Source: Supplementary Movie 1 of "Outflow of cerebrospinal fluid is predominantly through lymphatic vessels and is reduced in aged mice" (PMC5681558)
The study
The authors infuse fluorescent tracers into the CSF of anaesthetised mice, usually into a lateral brain ventricle, and use near-infrared stereomicroscopy to follow where the tracers go and whether and when they reach lymph nodes and the systemic blood.

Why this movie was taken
It monitors tracer in peripheral blood. A Prox1-GFP mouse (a lymphatic reporter line) received 2.5 µL of 200 µM P40D680, a 40 kDa pegylated near-infrared dye, in the right lateral ventricle. The saphenous vessel region of the left leg was then filmed noninvasively through shaved skin. The opening frames are a title card; the movie proper is a single greyscale panel of the near-infrared (Cy5 filter) channel, where brightness reports P40D680 plus tissue autofluorescence. Individual vessels are not labelled. Imaging started 5 min after the infusion ended, with one image every 15 s for about 55 min, at 25x. The printed clock (h:min:s) counts from the start of imaging. Scale bar 500 µm.

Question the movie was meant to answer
Does tracer infused into the CSF become detectable in the saphenous vessels, and if so, when and how does the signal change over time?

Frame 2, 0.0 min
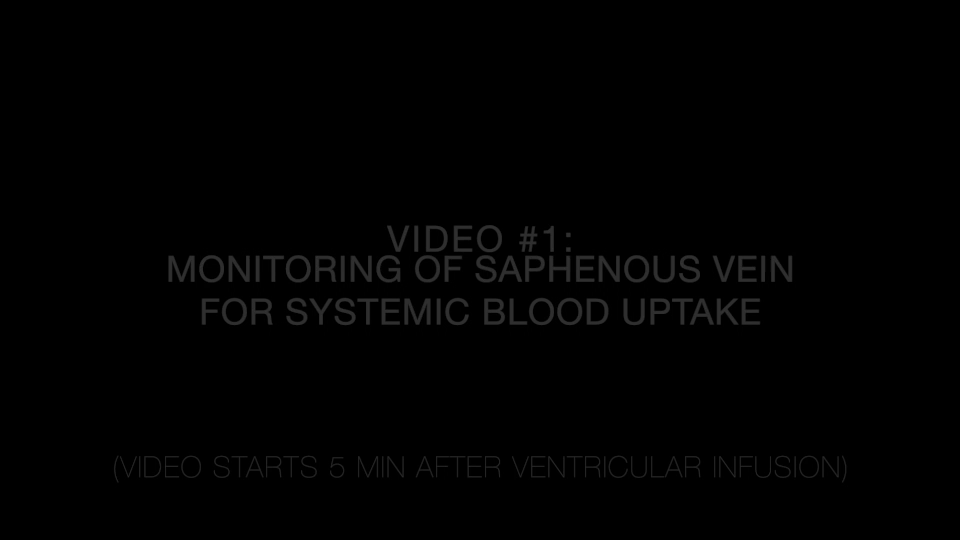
The system is the route by which CSF leaves the brain and reaches the bloodstream, sampled at a distant point, the saphenous vessels of the leg. CSF is made largely by the choroid plexus, passes from the ventricles to the subarachnoid space, and must drain continually. Proposed exits include arachnoid projections into the dural venous sinuses, and lymphatic routes along cranial nerves, through the cribriform plate and in the dura, which pass through lymph nodes and rejoin the blood at the large veins near the neck.

P40D680, at 40 kDa, should cross intact blood capillary walls poorly but enter lymphatics readily, so it probably leaves mainly with bulk fluid. Once in blood, it would circulate to the leg within seconds to minutes, so a delay before the saphenous vessels brighten would mostly reflect transit out of the CSF. A leg signal alone, however, cannot distinguish direct venous uptake from lymphatic delivery; early arrival would favour a fast route, and a lag would fit lymphatic transit.

This frame is only the title card, so no tissue is visible and the state of the vessels is unknown. It does confirm that filming starts 5 minutes after infusion, so any earlier arrival in blood would already be included in the first image.

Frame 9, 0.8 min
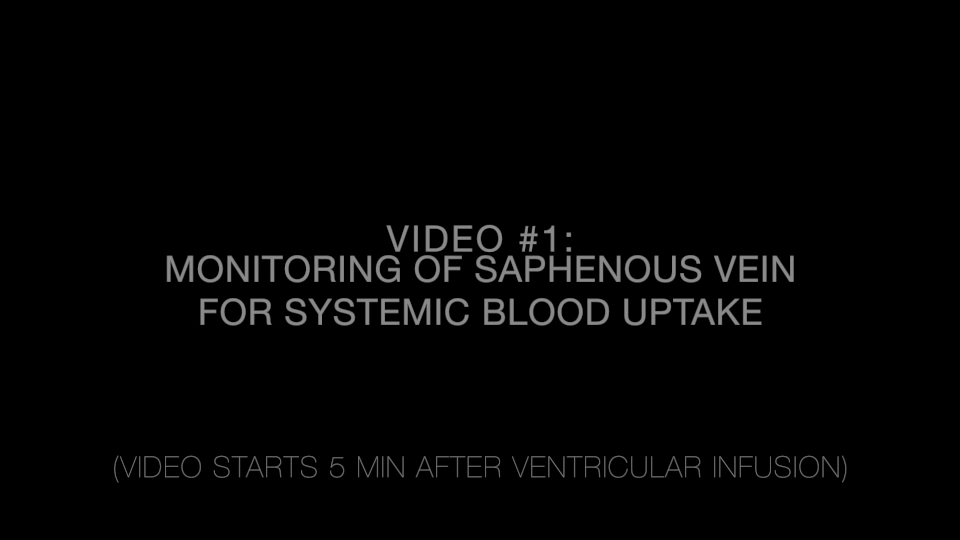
The leg vessels are still unseen, because only the title card is on screen and its fading-in lettering carries no biological signal. Nothing can yet be said about P40D680 in blood, and the time assigned to these frames is not physiological time: the experiment's own clock, counted from the start of imaging, has not appeared.

When tissue does appear, the first image will be a 5-minute post-infusion sample rather than a true pre-tracer baseline. Skin and muscle autofluoresce, so faint light at that point would not by itself mean tracer has arrived. The more telling evidence would be vessels gaining brightness relative to the tissue beside them, since tracer carried in plasma should mark the vessel lumen first, and a 40 kDa pegylated dye should probably leak only slowly into the surrounding interstitium.

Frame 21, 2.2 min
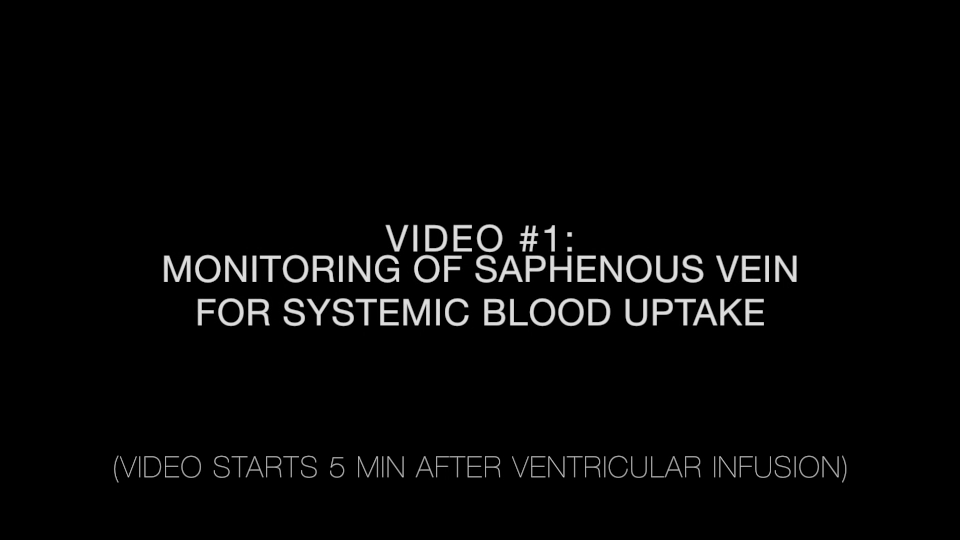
The leg vessels remain unseen and no physiological time has passed: the title card still fills the frame, and its brightening lettering says nothing about P40D680 in blood. Whether the tracer has left the CSF is as open as before.

The card names the saphenous vein, but the saphenous artery runs alongside it, and tracer mixed into the circulation should fill both. Because plasma passes around a mouse's whole circulation in seconds, images 15 s apart would probably not resolve an artery-before-vein sequence. Vessel brightness at each time should instead follow the plasma pool, set by the balance between tracer entering from the CSF and tracer lost by clearance or slow leakage into tissue. A gradual rise would therefore point to continuing delivery from the CSF rather than to slow blood flow in the leg.

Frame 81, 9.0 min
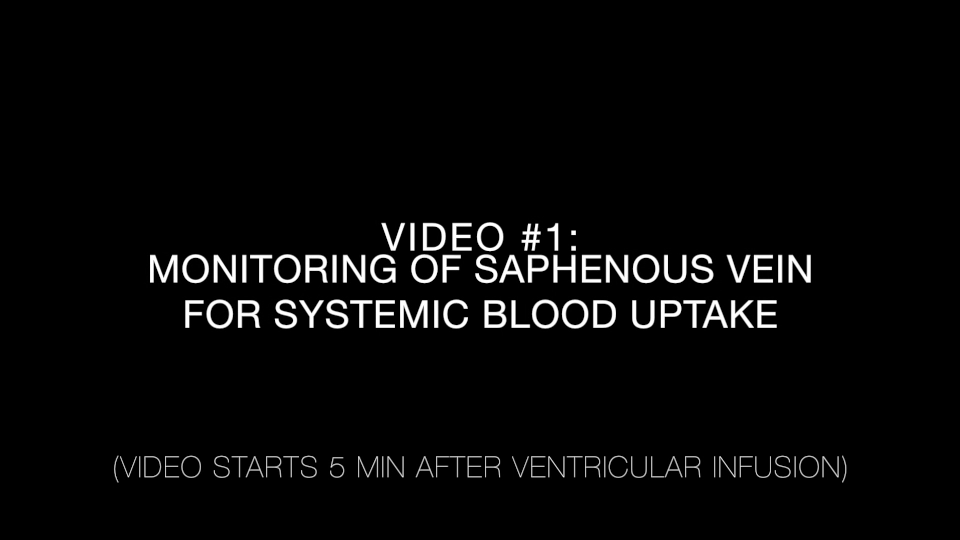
The leg vessels are still out of view and no experimental time has passed: only the title card is on screen, so these frames neither support nor weaken any route for P40D680 out of the CSF.

The dose does set a limit on what the vessels could show. The infusion carried about 0.5 nmol of tracer into a mouse CSF volume usually put at roughly 35-40 µL. If all of it reached about 1 mL of plasma, the concentration there would be near 0.5 µM, some 400-fold below the infusate. Early in drainage only a small fraction will probably have crossed, so the first vessel signal could be faint and hard to separate from skin autofluorescence. The moment the vessels become visibly brighter would then mark the detection threshold, and the first molecules could have entered blood somewhat earlier.

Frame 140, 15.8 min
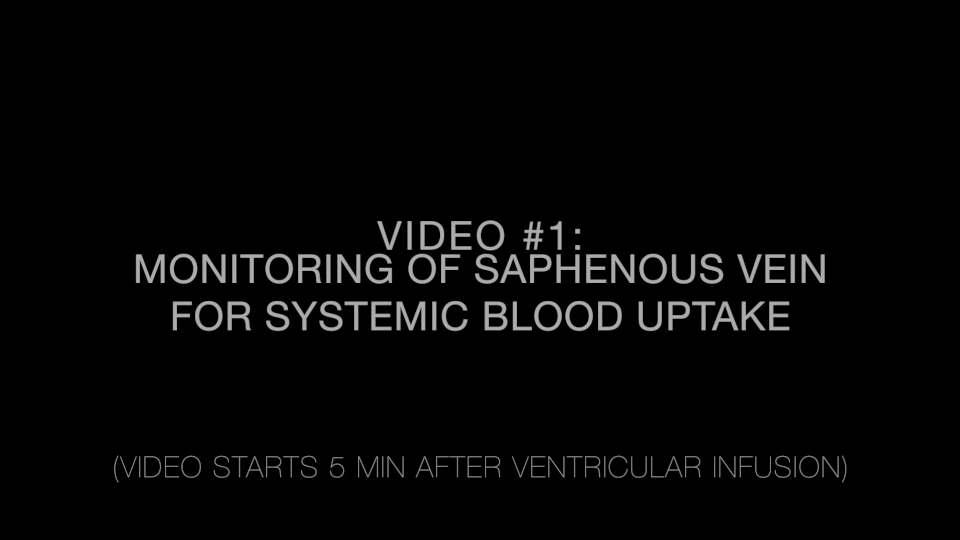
The saphenous vessels still cannot be seen and the experiment's clock has not started. The title card is only now fading out, so its dimming says nothing about P40D680 being cleared, and every route out of the CSF remains open.

One condition will affect how any delay is read once the leg appears. The infusion adds 2.5 µL, roughly 6-7% of the CSF volume estimated earlier, and probably raises intracranial pressure briefly, which could speed outflow at first. By 5 minutes after infusion that pressure may have largely settled, though this movie does not measure it. Anaesthesia acts too: in other rodent work it alters CSF production and drainage, depending on the agent. The timing of tracer arrival in the leg blood will therefore describe drainage in an infused, anaesthetised mouse, and may not equal the rate in an awake one.

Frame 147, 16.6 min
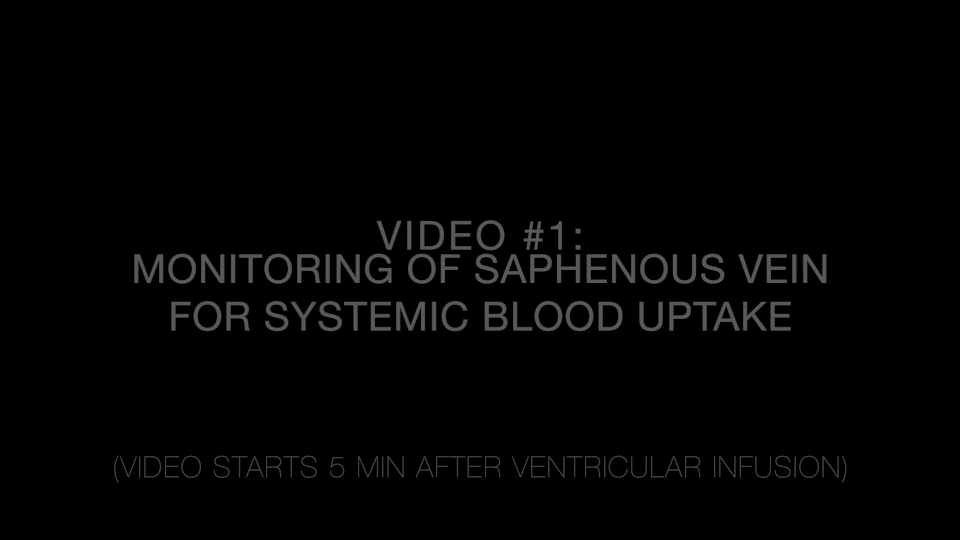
The saphenous vessels remain out of view and no experimental time has passed. The title card is still fading, so P40D680 in blood is neither shown nor ruled out.

What happens to the tracer once it is in plasma will shape any later signal. PEG chains bind a lot of water, so a 40 kDa PEG behaves in solution like a considerably larger protein, and in other work PEGs of this size are filtered by the kidney slowly, with plasma half-lives of hours. Over a 55-minute recording, P40D680 reaching the blood should therefore mostly accumulate. If so, vessel brightness would act roughly as a running total of tracer delivered from the CSF, and its slope would approximate the delivery rate. A plateau would then suggest that delivery is slowing or being matched by losses, rather than that drainage has stopped.

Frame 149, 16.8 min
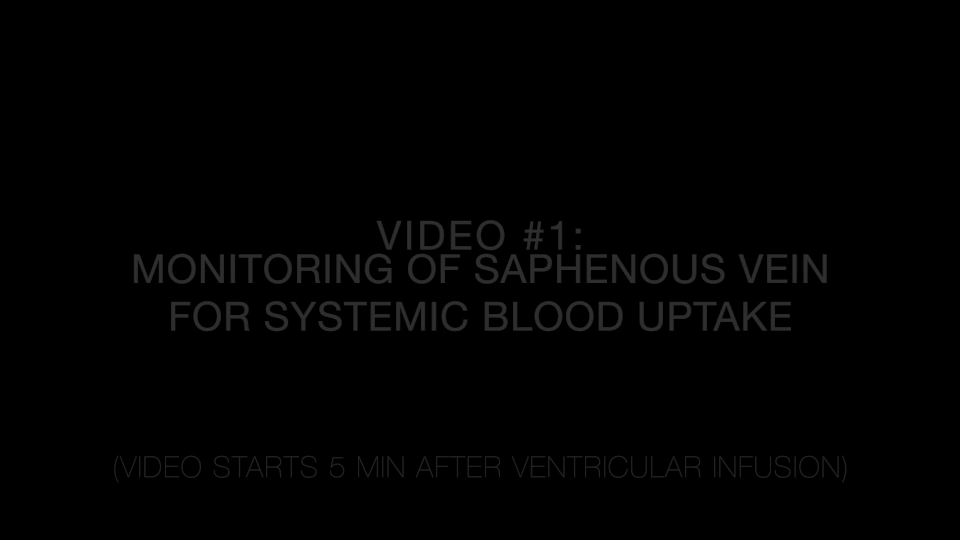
The saphenous vessels are still out of view and no experimental time has passed. The title card is only fading further, so these frames say nothing about whether P40D680 has left the CSF.

When the leg appears, its vessels may not start out neutral against the surrounding tissue. Haemoglobin absorbs some far-red light, and deoxygenated haemoglobin absorbs more than oxygenated, so blood without tracer could look darker than the autofluorescent tissue beside it, the vein probably more so than the artery. The first tracer in plasma might then only cancel that shadow, and the vessels would stand out as bright only once more had arrived. A dark vessel losing contrast would therefore be an early hint of tracer in blood, before any clear brightening.

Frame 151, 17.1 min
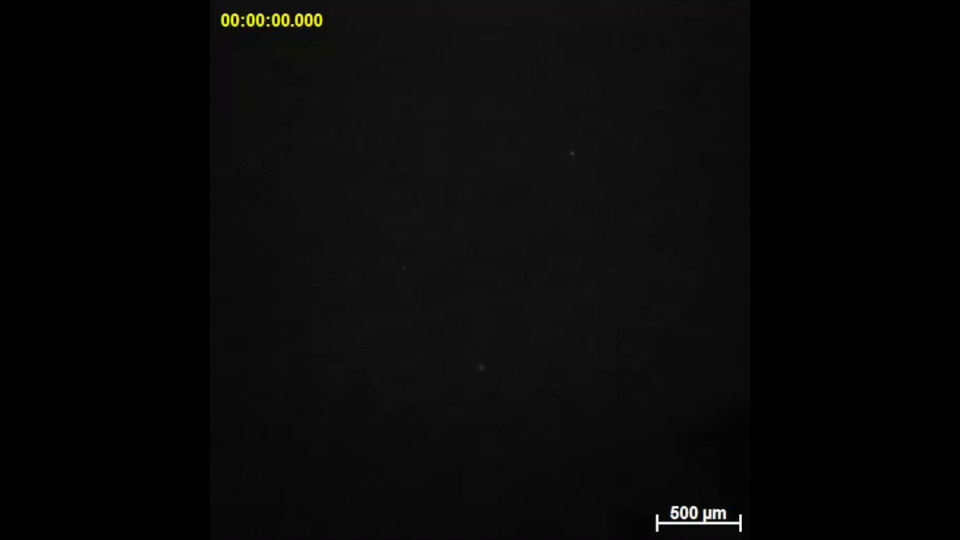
At the start of imaging, 5 minutes after infusion, the leg's blood carries no detectable P40D680. The clock reads zero, and the skin and underlying tissue give only a faint, nearly even glow, with no vessel standing out from its surroundings. A few isolated bright specks do not trace a vessel and are probably surface particles or hair follicles.

Most of the tracer is therefore probably still in the CSF or on its way out, since it must leave the ventricles and reach an exit before it can enter blood. This argues against rapid, large-scale transfer into blood within 5 minutes, but a small amount could be circulating below the detection limit, so direct venous uptake is not excluded. The low autofluorescence makes this image a useful near-baseline. It also weakens my earlier suggestion that vessels might first appear as dark shadows: none is discernible, perhaps because the tissue glow is too weak for haemoglobin absorption to show.

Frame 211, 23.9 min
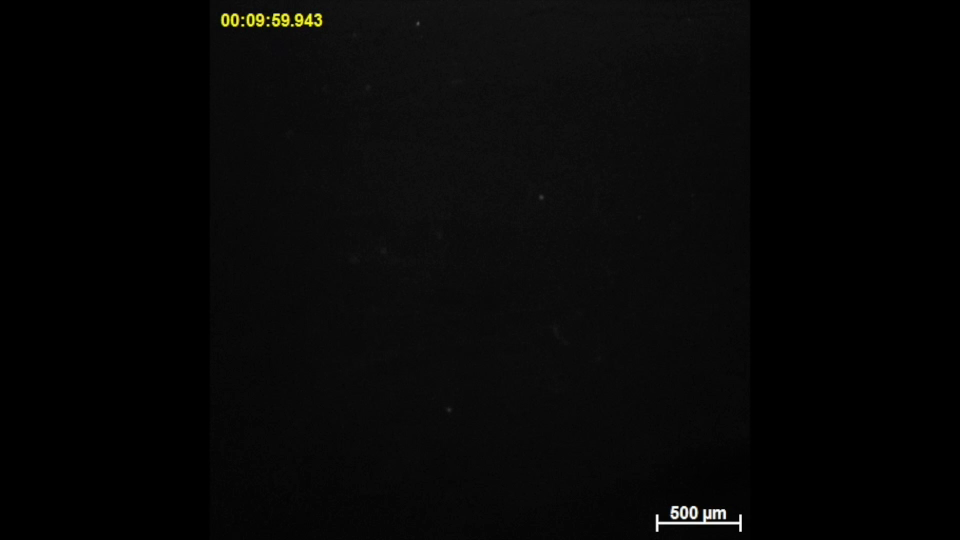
The leg's blood still carries no detectable P40D680 10 minutes into imaging, 15 minutes after infusion ended. No vessel separates from the surrounding tissue, whose glow falls by about a fifth over the interval, probably because tissue autofluorescence bleaches or the skin settles slightly out of focus. The specks and a faint curved streak shift together by about 320 µm, slowing from roughly 40 to 24 µm per minute, so they are probably fixed to skin that is settling; they are not tracer moving in blood.

This lengthening silence matters because mouse CSF is usually estimated to turn over by roughly 1% per minute. If tracer mixed at once and passed straight into veins, about a tenth could be in blood by now, giving plasma tens of nanomolar. The absence of signal therefore fits a delay, probably while tracer moves from ventricle to subarachnoid space and then through exit pathways, including lymphatic vessels and nodes. In other work with the same tracer and dose, blood was likewise not above background at 15 minutes in mice under ketamine/medetomidine, though it already was in awake mice (PMC6338719). The silence weakens the case for rapid, bulk venous uptake, but cannot exclude slow uptake, because the movie gives no detection threshold.

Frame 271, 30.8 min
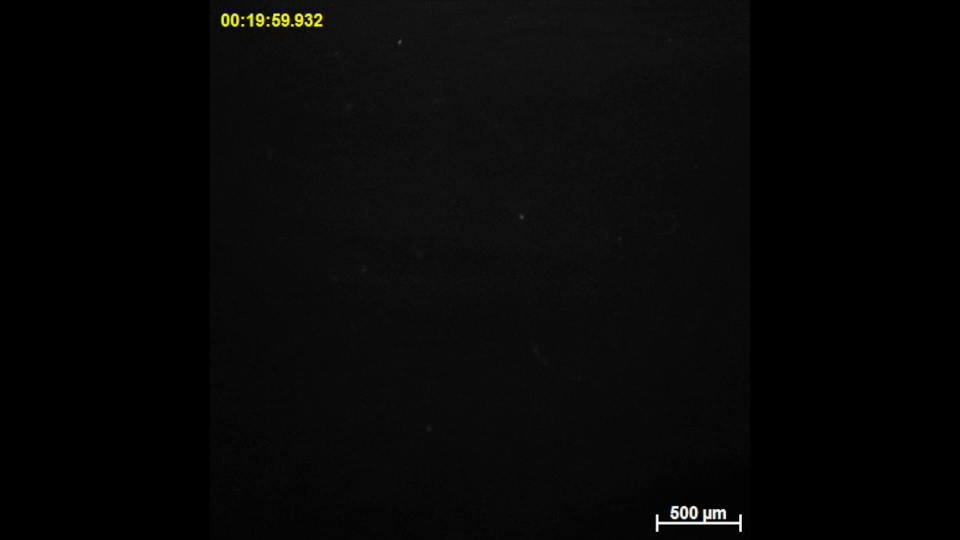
The first trace of P40D680 has probably reached the leg's blood by 20 minutes into imaging, 25 minutes after infusion ended. The tissue glow stops falling at about 14 minutes and turns upward, and from roughly 17 minutes faint parallel bands begin to gain on the tissue beside them. At 20 minutes they are at the edge of what a single image shows, but become distinct when neighbouring images are averaged. The skin specks drift about 165 µm over the interval, slowing from about 20 to 12 µm per minute; because the bands emerge even when this drift is taken out, a vessel signal explains them better than moving skin does.

With immediate mixing and roughly 1% turnover per minute, about a fifth of the dose would now be in blood, near 0.1 µM in plasma. So weak a signal makes that picture harder to sustain and favours a real lag, with most tracer probably still spreading through the subarachnoid space or held in lymphatic vessels and nodes upstream of the veins. Slow CSF flow could also explain it: published production rates in mice range from about 0.09 to 0.33 µL per minute depending on method (PMC9753305), so true turnover may be well below 1% per minute. Loss of light through skin could hide some tracer too.

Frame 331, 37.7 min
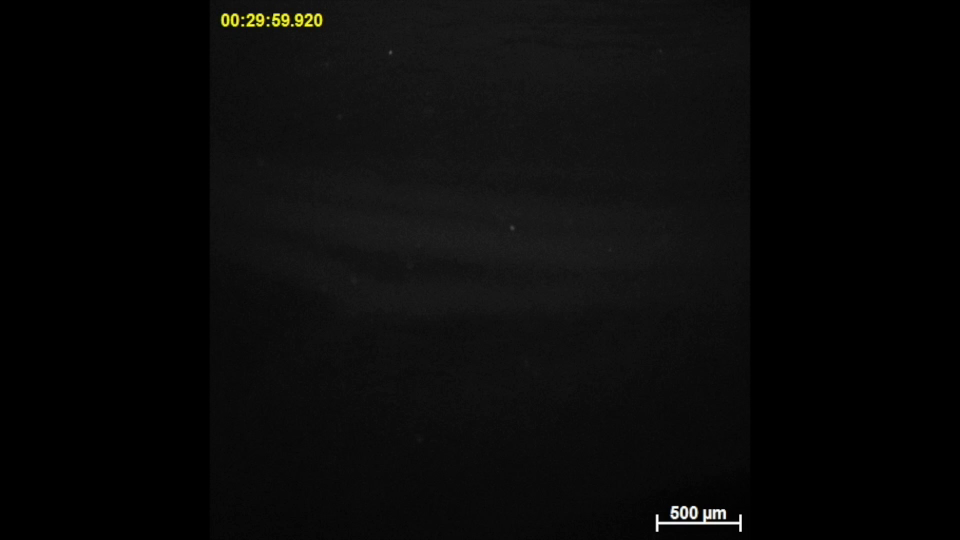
P40D680 is now clearly entering the leg's blood and building up there. The faint bands of the previous interval become discernible by eye at about 23-25 minutes on the clock and plain by 30, or 35 minutes after infusion. The brightest gains roughly three-quarters in these 10 minutes, against about a quarter for tissue beside the bundle, and its rate of gain about doubles. The continuous, branching-like course and steady gain over the darker strip between bands fit tracer filling the saphenous vessels. Skin movement is an unlikely cause, because the specks drift only about 85 µm and the bands travel with them while brightening. The bands appear together, as expected if tracer is already mixed through the circulation, so artery and vein cannot be told apart.

The gradual, quickening rise suggests continuing delivery from the CSF into plasma. A lag of 20-30 minutes fits transit through lymphatic vessels and nodes better than prompt, bulk venous uptake, but the leg cannot reveal the route, and slow venous entry crossing the detection threshold remains possible. The surrounding tissue also brightens, probably from capillary blood or scattered vessel light.

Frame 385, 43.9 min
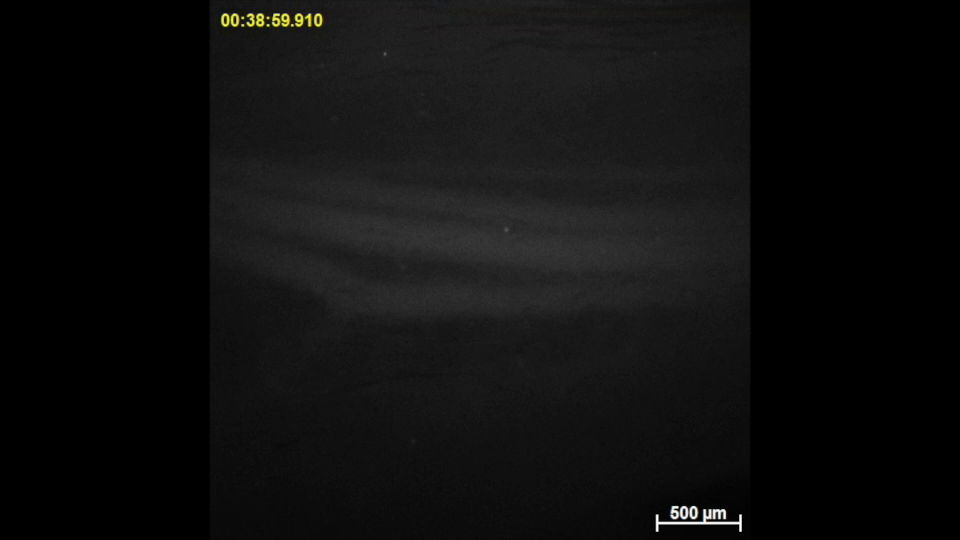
The saphenous vessels keep gaining P40D680, and faster than before, so tracer is still entering blood faster than it is lost, 44 minutes after infusion ended. The long bands brighten by about four-fifths over these 9 minutes with no plateau, their rate of gain rising by roughly two-fifths before levelling off late in the interval, and contrast with the dark strips between them grows. The skin specks drift only about 35 µm, so the rise is not movement.

At least three bands resolve, with a fainter one along the edge of the bundle, fitting an artery, accompanying veins and branches, though which is which remains a guess. All strengthen together, as expected if each samples the same mixed plasma.

The dark strip between the main bands also gains, by about two-thirds as much as they do, and tissue outside the bundle by less than half. Light scattered sideways from the vessels probably accounts for much of this. Because the vessels still pull away from the strip, most tracer probably remains inside them, consistent with slow leakage of a 40 kDa PEG, although some leakage is possible. Since PEG clears slowly, the climb probably reflects accumulating delivery from CSF. The quickening could mean that outflow speeds up as tracer reaches more exits, but it adds nothing to distinguish lymphatic from venous entry.

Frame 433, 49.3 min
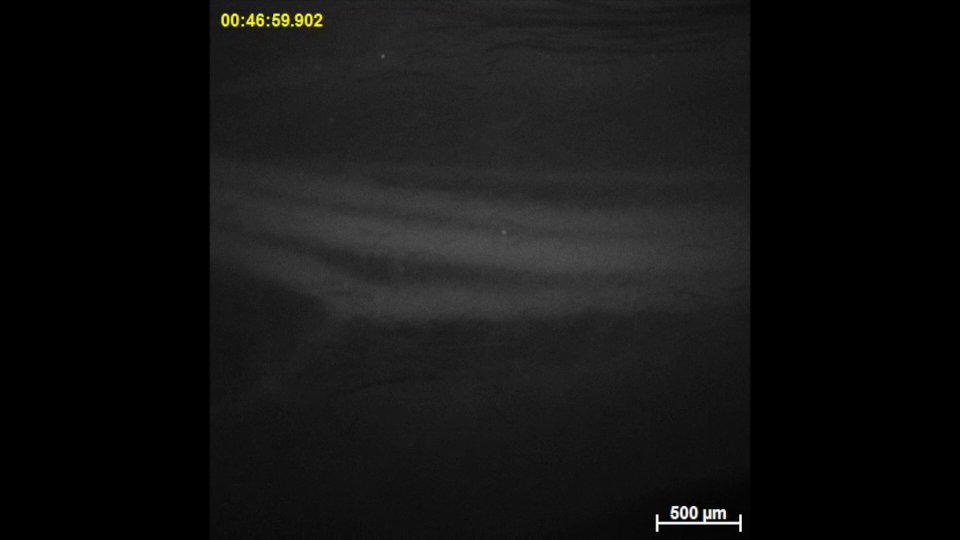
P40D680 is still accumulating in blood 52 minutes after infusion ended, so delivery from the CSF continues to outpace loss. The saphenous bands brighten steadily over these 8 minutes, with no plateau or sudden step, while the skin specks drift only about 15-20 µm.

A fainter, narrower streak leaving the lowest band obliquely is now easier to make out. It is probably a side branch, and its gradual emergence supports tracer filling a connected vascular bed rather than a few isolated channels.

The surrounding tissue and the dark strips also brighten, though less than the bands, and fine dark lines, probably hairs or skin creases, stand out more against this glow. Small vessels carrying tracer, light scattered from the larger ones and some leakage could all contribute. The dark strips between the bands may be perivascular tissue or the saphenous nerve that accompanies these vessels, but the movie cannot identify them. The sustained rise fits slow, prolonged drainage, whether lymphatic or venous.

